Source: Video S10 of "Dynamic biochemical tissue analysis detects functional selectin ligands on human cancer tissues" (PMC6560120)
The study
The authors coat 10 µm polystyrene microspheres ("probes") with a selectin or an antibody and perfuse them over sections of human tissue in a parallel plate flow chamber at a defined wall shear stress. They use this flow assay to look for molecules on the tissue that can bind the probe under flow, and compare it with ordinary static immunostaining.

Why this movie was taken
It belongs to the experiments with probes carrying HECA-452, a rat monoclonal antibody that mainly recognises the sugars sialyl Lewis X and sialyl Lewis A. The tissue is a formalin-fixed, paraffin-embedded, deparaffinised section of signet ring cell colon carcinoma from a 48-year-old patient. It is fixed tissue, so only the probes are expected to move. There is one unlabelled greyscale panel; probes appear as small dark circles. For this experiment the paper gives 250,000 probes/mL and 0.50 dyne/cm². Video for counting probes was captured at 10 frames per second; the playback rate of this file is not stated. No clock or scale bar is visible.

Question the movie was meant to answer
How do HECA-452-coated probes behave as they pass over this tissue under flow, and does this differ between regions of the section?

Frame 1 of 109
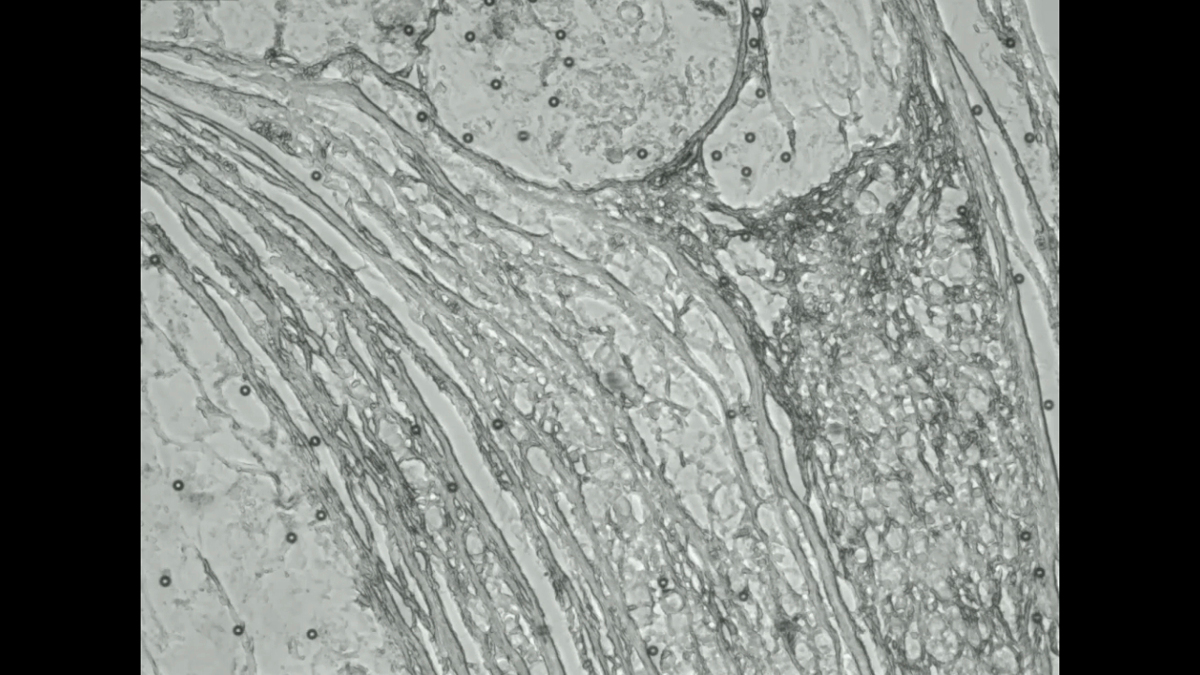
This fixed section of signet ring cell colon carcinoma can no longer respond, but it still carries the sugars its cells made in life. Signet ring cells fill with mucin, and in many colon carcinomas mucins and other surface glycoproteins end in sialyl Lewis X or A, the sugars that let circulating tumour cells catch on endothelial E-selectin. HECA-452 recognises those sugars, so each coated microsphere tests whether enough of them are exposed for bonds to form quickly and hold against 0.50 dyne/cm² of shear.

The tissue offers several surfaces. Pale, rounded compartments with wispy contents, walled by thin septa, are probably pools of secreted mucin; another pale area lies beyond the fibrous bands. Long parallel bands look like collagenous stroma or smooth muscle, and a dense meshwork of small, round, clear-centred profiles may be packed signet ring cells. Without a stain, these identities are provisional.

Probes are already present, many of them over the pale compartments, with others scattered along the bands and few over the middle of the stroma or the dense meshwork. That hints at mucin capture, but one frame cannot separate bound probes from rolling or passing ones; persistence and speed in each region will.

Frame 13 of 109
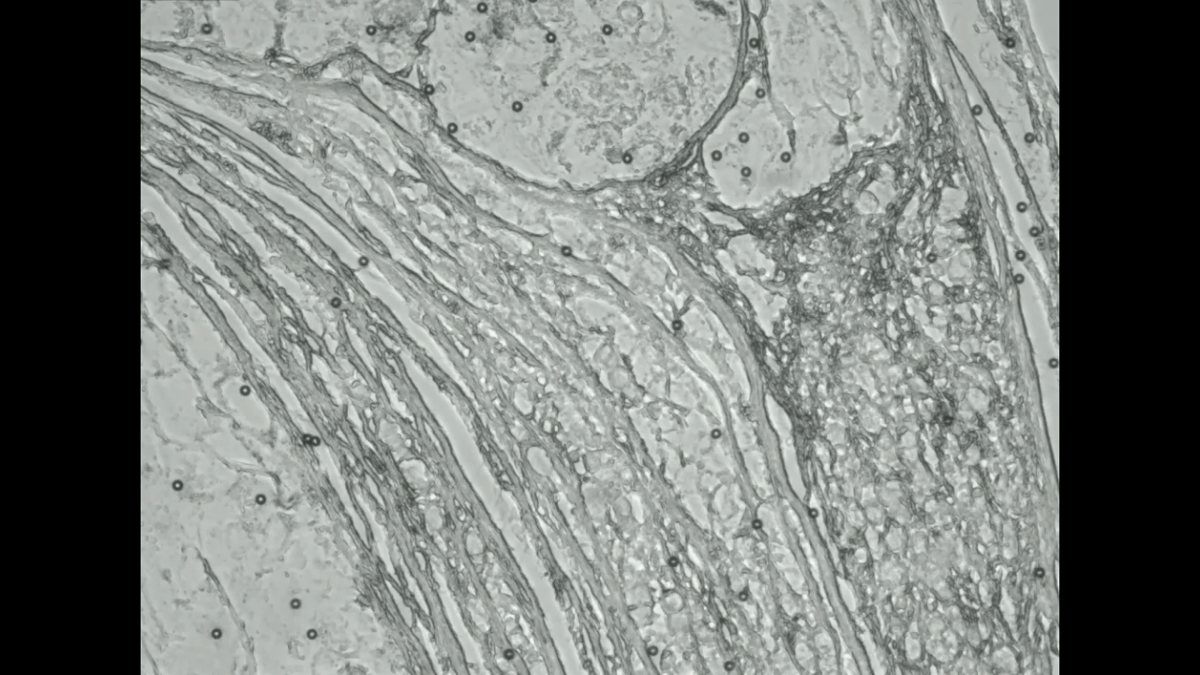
Adhesion now separates from transport, and capture is visible. Probes over the stromal bands and dense meshwork sweep past at about three probe diameters per frame, so few lasting bonds form there. In the large mucin-like compartment, one arrival instead brakes over about six frames from two and a half diameters per frame to half; another drops from two to 0.2 near its downstream septum; and one leaving the bands stops in the far pale area within about four frames. Bonds to sialyl Lewis sugars probably form there faster than shear breaks them.

In the smaller compartment, three probes keep their positions and a fourth edges along. In the large one, several creep at roughly a tenth of the passing speed or less. This looks like rolling, although rotation is not resolved.

Regions are not uniform: several probes cross the far pale area at nearly free speed. The study's human IgG control over this same field leaves the compartments almost empty, which argues against simple trapping, although its probes pass about 1.4 times faster. A few fixed probes, including one in the far pale area and one on the stroma, sit at the same spots in that control, so they are probably stuck residue and not evidence of binding.

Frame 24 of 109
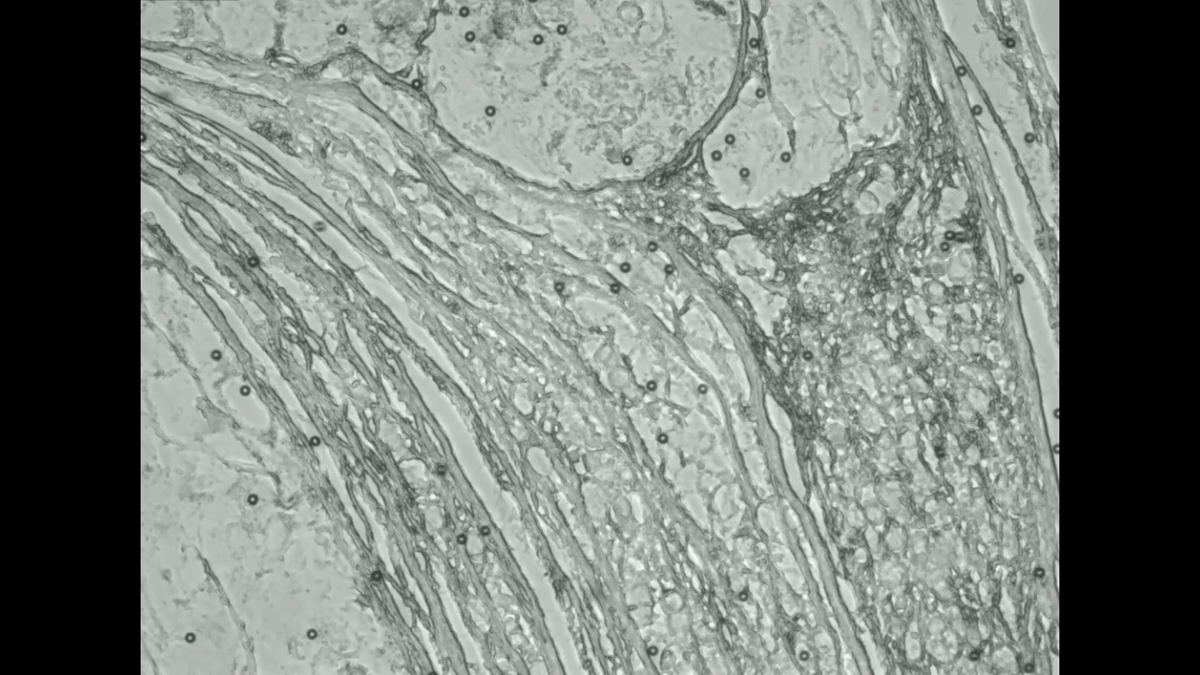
Adhesion proves local and reversible. A probe creeping just inside the large compartment's downstream septum passes onto the stromal bands and returns to nearly three diameters per frame, crossing to the bands' downstream end without catching again. Its last bonds probably broke where the HECA-452 sugars become too sparse to replace them, although loss of contact at the raised septum could do the same.

The stroma also has a slow patch. A probe that entered a pale pocket between the bands at over two diameters per frame brakes within a few frames and then creeps, covering about five diameters in this interval. Exposed sugar or mucin in the pocket could hold it, as could relief.

Elsewhere the contrast is clear: a loose group leaves the pale strip beyond the meshwork, sweeps across the presumed signet ring cells and reaches the bands at near-constant speed. Meanwhile, within the large compartment, two probes barely move, while others creep from about one to four diameters in total. The fourth probe in the small compartment speeds up slightly but stays held. That spread suggests uneven sugar density, though coating differences between probes would also fit.

The far pale area still both holds some probes and lets others through.

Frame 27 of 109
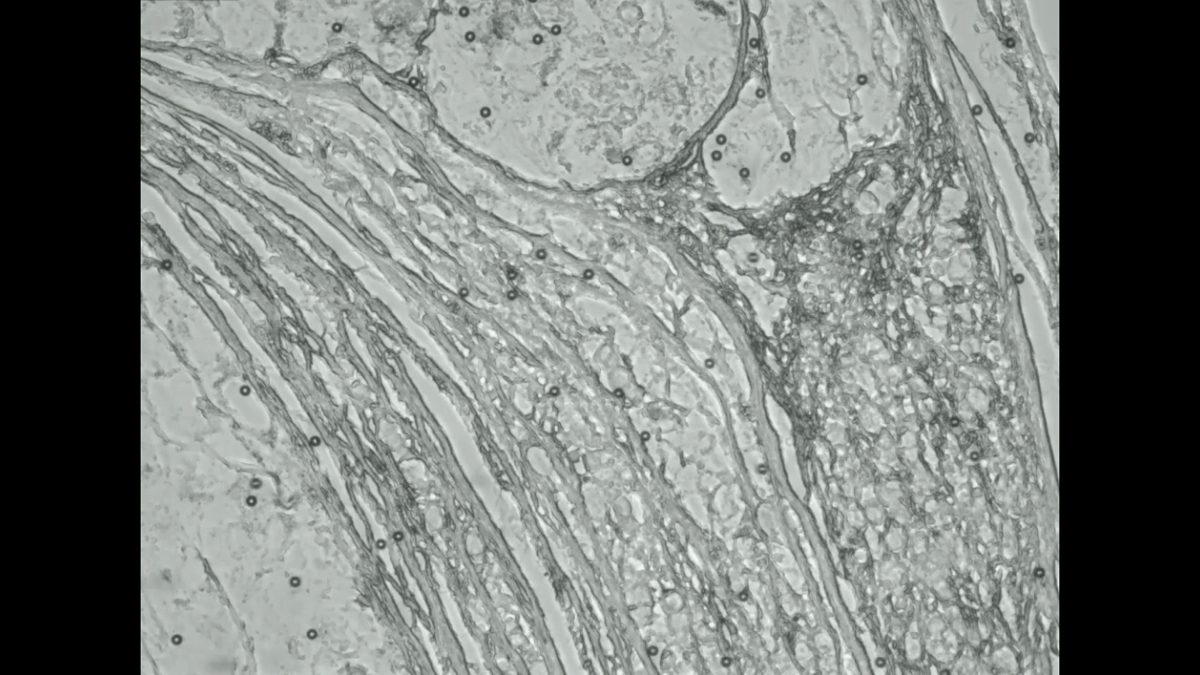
Attachment strength now separates into firm arrest and slow creep. In the large mucin-like compartment four probes stay essentially put, while two creep about half a diameter; in the small one three hold while the fourth advances nearly a diameter. Multiple antibody-sugar bonds probably resist shear here, with the creepers replacing theirs step by step.

The stroma is still not entirely non-adhesive. Most of the group crosses at about three diameters per frame, but the probe in the pale pocket between bands keeps creeping at about half a diameter per frame, as it has for more than ten frames, and nears the strand at the pocket's downstream edge. An isolated patch of sugar or secreted mucin could slow it, as could uneven relief.

Arrival alone does not guarantee capture: a new probe enters the small compartment without slowing yet, and others cross the far pale area near free speed while its neighbours hold. One blurred probe passes there faster than the sharp ones, probably too high in the stream to test the surface.

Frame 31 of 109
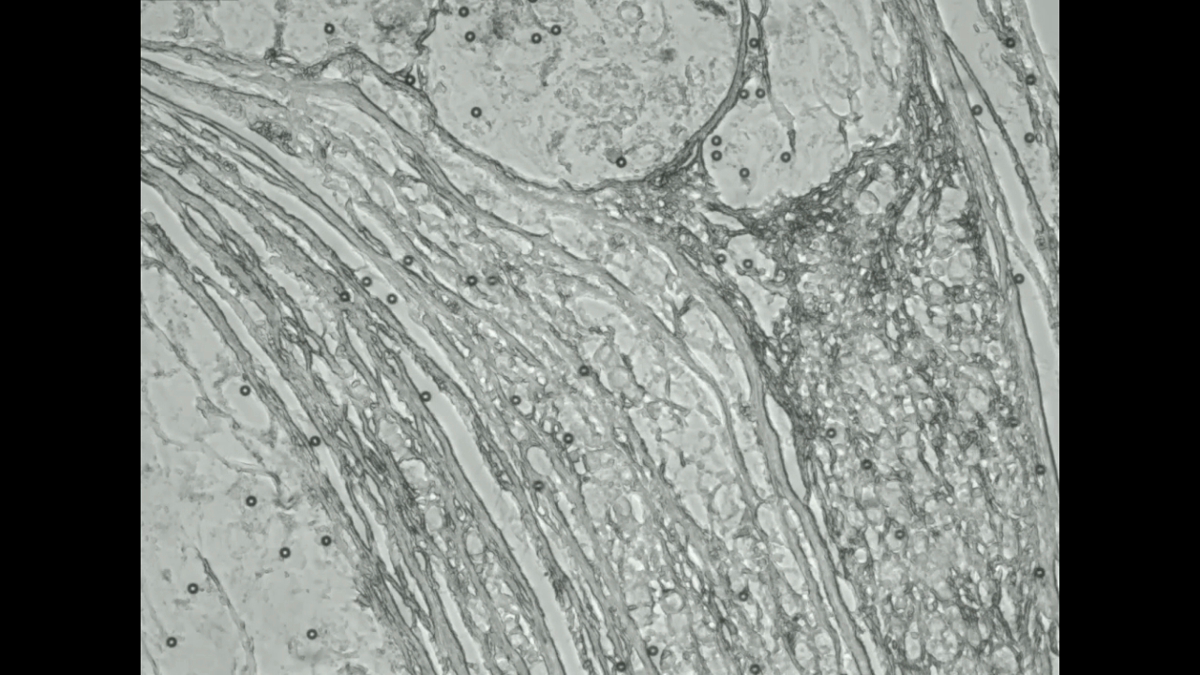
Capture repeats in the far pale area. A probe that crossed the bands at a little over two diameters per frame slows on entering it and then moves only about a quarter of a diameter, while its companion slows but keeps travelling. Bonds to exposed HECA-452 sugars probably form as the first probe meets denser sugar, though a raised tissue edge could also brake it.

The stromal hold ends after about fifteen frames. The probe in the pale pocket reaches the strand at its downstream edge, stops for about a frame, then lets go and regains nearly three diameters per frame. Whatever slowed it, sugar or relief, lasted across the pocket but not beyond it. Others keep sweeping over the presumed signet ring cells without catching.

Even where neighbours stay bound, capture is not certain: the newcomer to the small compartment slows only modestly and passes close by a held probe. The creeping fourth probe there nearly stops, while in the large compartment two still creep half to one diameter beside firmly held ones.

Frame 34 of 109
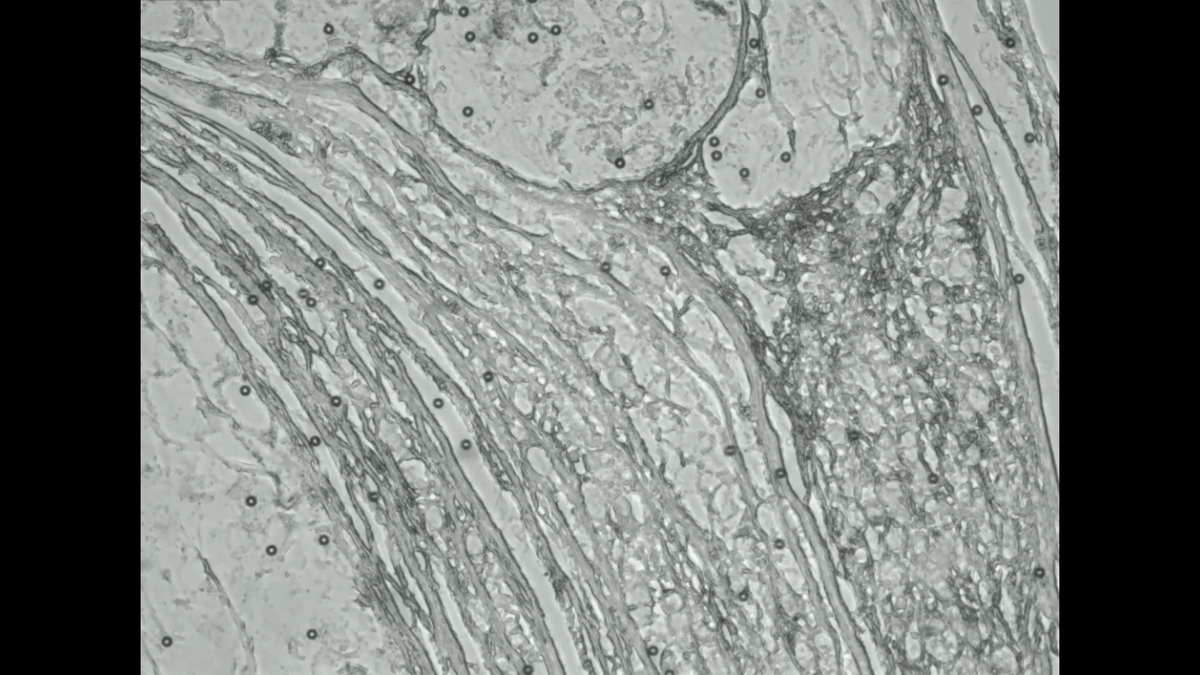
The newcomer shows that contact with a mucin-like compartment does not guarantee a lasting bond. It passes the held probe in the small compartment, crosses the septum and enters the large one at nearly three diameters per frame, without catching. It stays in focus, so it probably travels close to the tissue. Sparse accessible HECA-452 sugars along its path, too brief a contact, or a less well coated probe could each explain this. Around it, most attached probes hold, while two in the large compartment creep about half a diameter.

Height in the stream matters too. Over the bands, a blurred probe overtakes a sharp one at about twice its speed, as expected of a probe farther from the surface, so its failure to bind says little about the stroma.

The far pale area still gives mixed outcomes: one probe creeps steadily, about 0.4 diameter per frame, its neighbour barely moves, and another leaves at about two. Over the presumed signet ring cells, moving probes sweep through without catching.

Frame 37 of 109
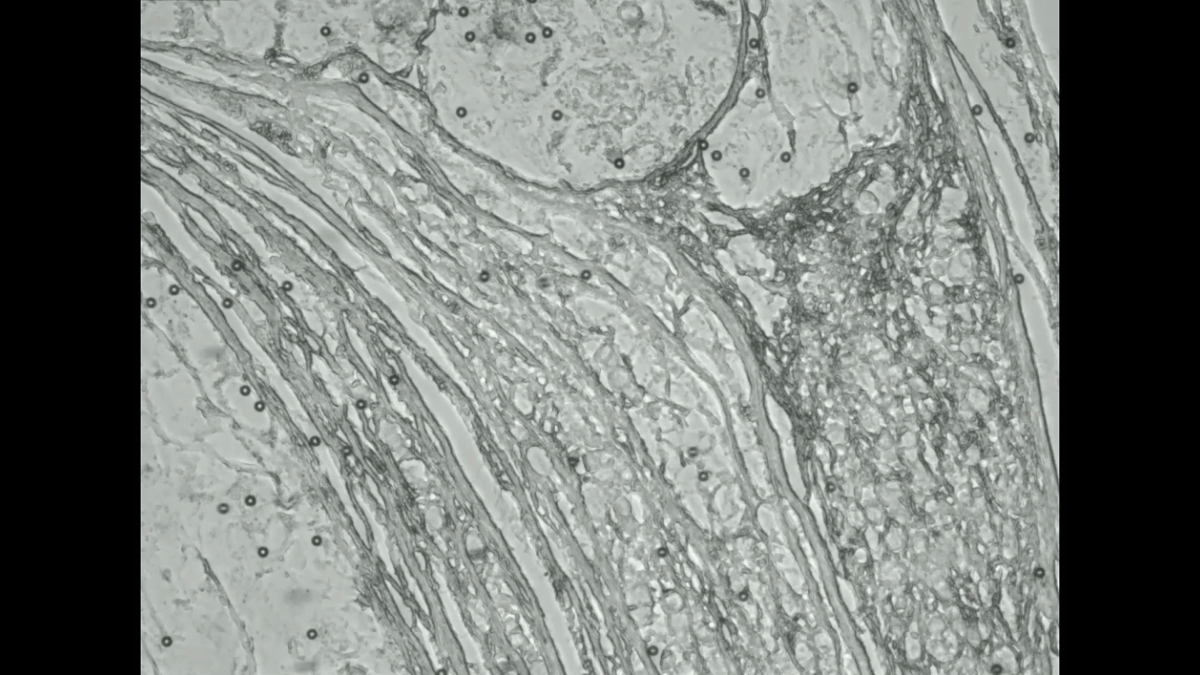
Release is now visible at the downstream rim of the large compartment. A probe almost stationary on the septum moves about a third of a diameter, then more than one, then about two and a half as it returns to the stream. Its few remaining bonds probably broke under shear and were not replaced beyond the rim, though rolling off a raised edge would look similar.

Contact again proves insufficient for capture: the newcomer crosses the large compartment at nearly three diameters per frame, while attached probes around it hold or creep less than one diameter. In the small compartment, the creeping probe advances about one diameter onto the septum as another probe enters upstream without slowing.

In the far pale area, one arrival slows from nearly three diameters per frame to under two beside a held probe, perhaps beginning to form bonds. Two others enter unslowed, and a blurred one crosses at four to five, too fast for surface contact. The presumed signet ring cells still catch none of the moving probes.

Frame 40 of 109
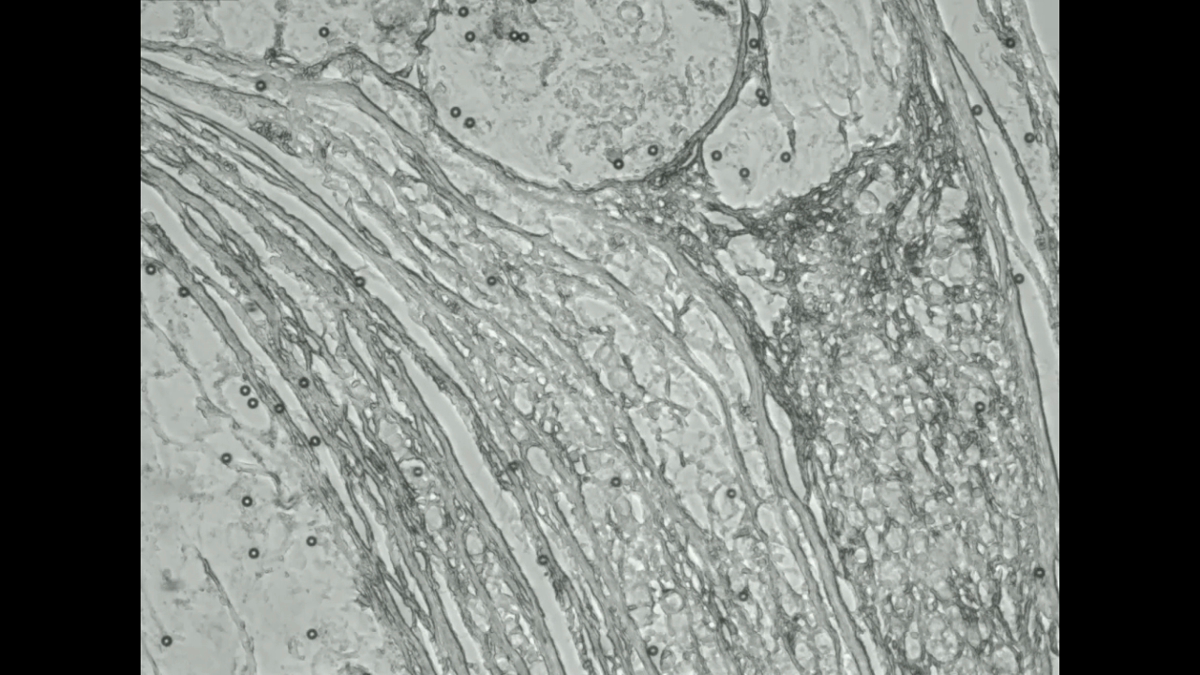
Bound probes are turning over: some lose their hold as another tightens its own. In the far pale area, the arrival that was slowing now creeps less with each frame, from 0.4 to 0.1 diameter, and nearly stops about a diameter from a fixed neighbour. That fits capture by accumulating antibody-sugar bonds. The neighbour itself says little, because a probe sits at that exact spot in the human IgG and P-selectin runs on this field, and it may even obstruct the arrival.

The reverse happens at the small compartment's septum. Its long-creeping probe enters the large compartment at nearly two diameters per frame, then slows to just over one. It may be exchanging lost bonds for new ones, though septum relief could affect its speed.

In the large compartment one creeping probe catches up with another until they touch, and by the last frame one is clear on the downstream side. The follower probably swung around its partner, although it could instead have nudged it loose.

The newcomer still crosses uncaught, and another probe reaches a held one in the small compartment unslowed. The probe released at the rim sweeps over the bands at about three diameters per frame, as others do over the meshwork.

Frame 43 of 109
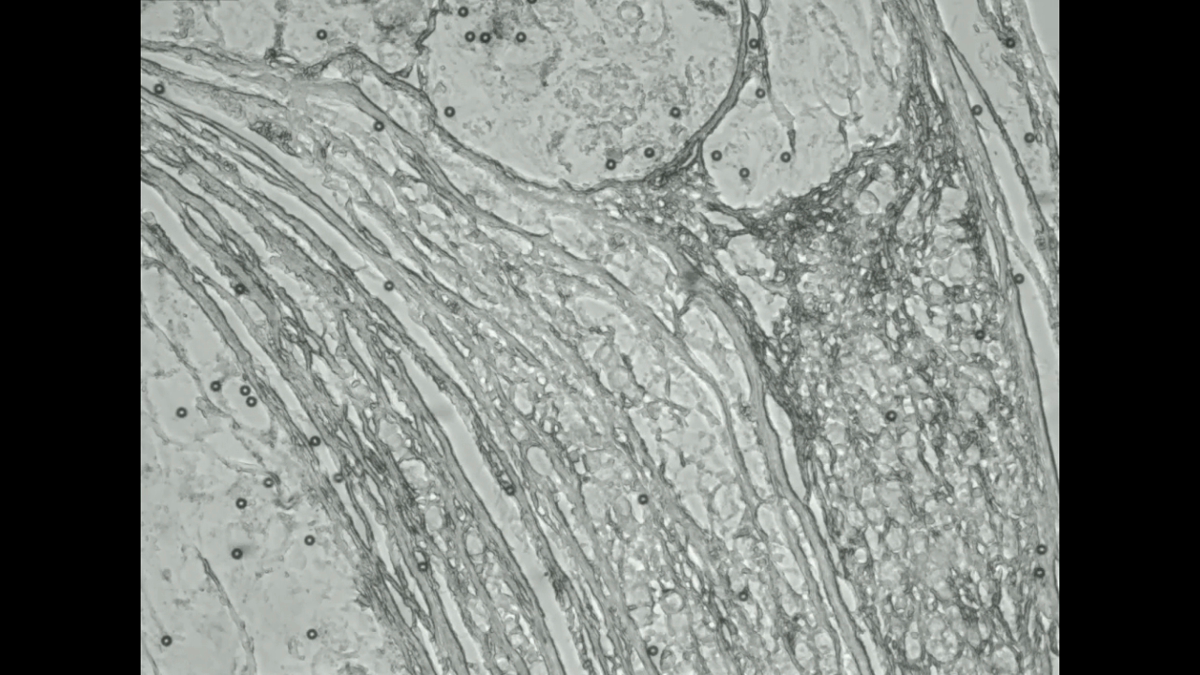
Bonds are being remade on some probes even as others fail to form them, so binding probably depends on each probe's immediate contact as well as the region. The probe that lost its hold at the small compartment's septum now moves only about 0.4 diameter inside the large compartment, supporting recapture there. In the touching pair, the downstream probe jumps about one and a half diameters, then about half a diameter per frame, while its partner barely moves; this uneven stepping fits intermittent antibody-sugar bonds rather than uniform drag.

Proximity to a bound probe is not enough for capture. The newcomer leaves for the bands at about two and a half diameters per frame, and a second follows past the small compartment's held probe and into the large one at similar speed. In the far pale area, two arrivals pass almost touching the newly held probe and its fixed neighbour without slowing lastingly; the held probe keeps its place, now in contact with that neighbour, which could be helping to hold it. Another creeper there advances unevenly. Over the presumed signet ring cells, moving probes still pass uncaught.

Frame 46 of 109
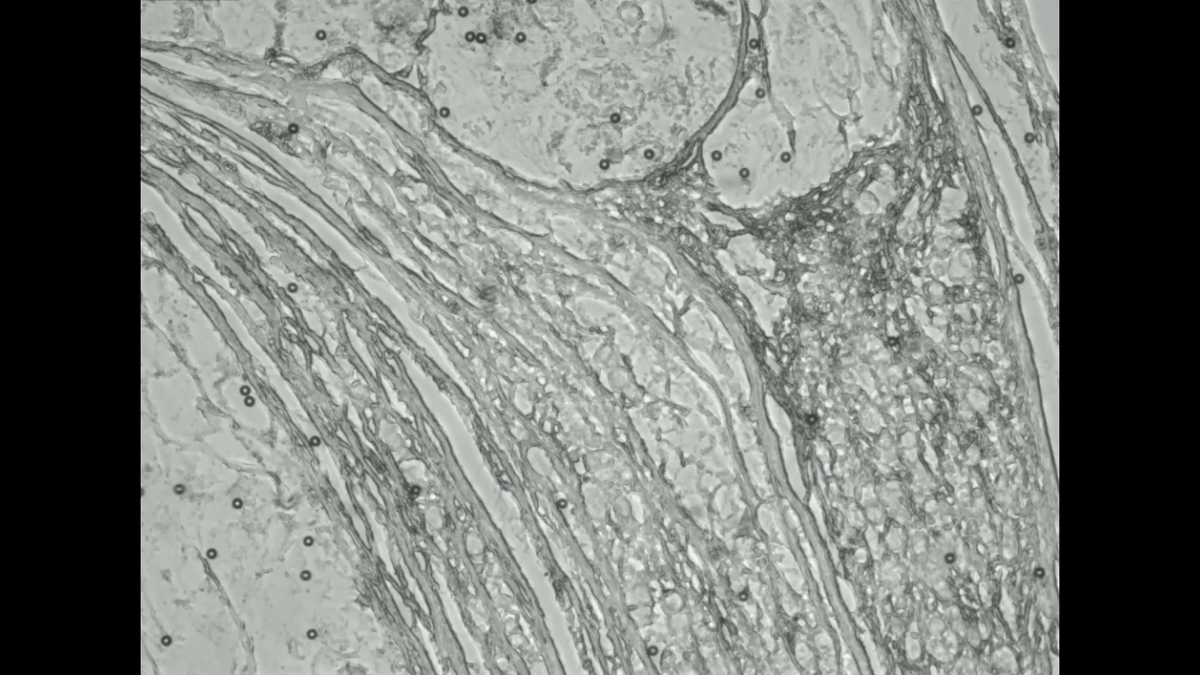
Capture is beginning on a probe inside the large mucin-like compartment. The second newcomer, which had passed the small compartment's held probe uncaught, brakes from nearly three diameters per frame to about one and a half, then about one. HECA-452 bonds are probably forming as it meets denser sialyl Lewis sugar, although uneven mucin relief could also slow it. The first newcomer followed a similar route uncaught and is still sweeping over the bands, so initial bonding may be a matter of chance.

Established bonds mostly hold. The probe that jumped away from its partner has come up behind another, firmly held probe and closes on it by under half a diameter, while the partner it left stays almost still. Two others near the septum creep a similar distance.

In the far pale area, the recently held probe stays beside its fixed neighbour while the two arrivals leave at their passing speed. Two more cross at three and a half to five diameters per frame, probably too high to bind, while one creeper speeds up slightly to nearly one. Over the presumed signet ring cells, moving probes keep passing at two to three diameters per frame, still uncaught.

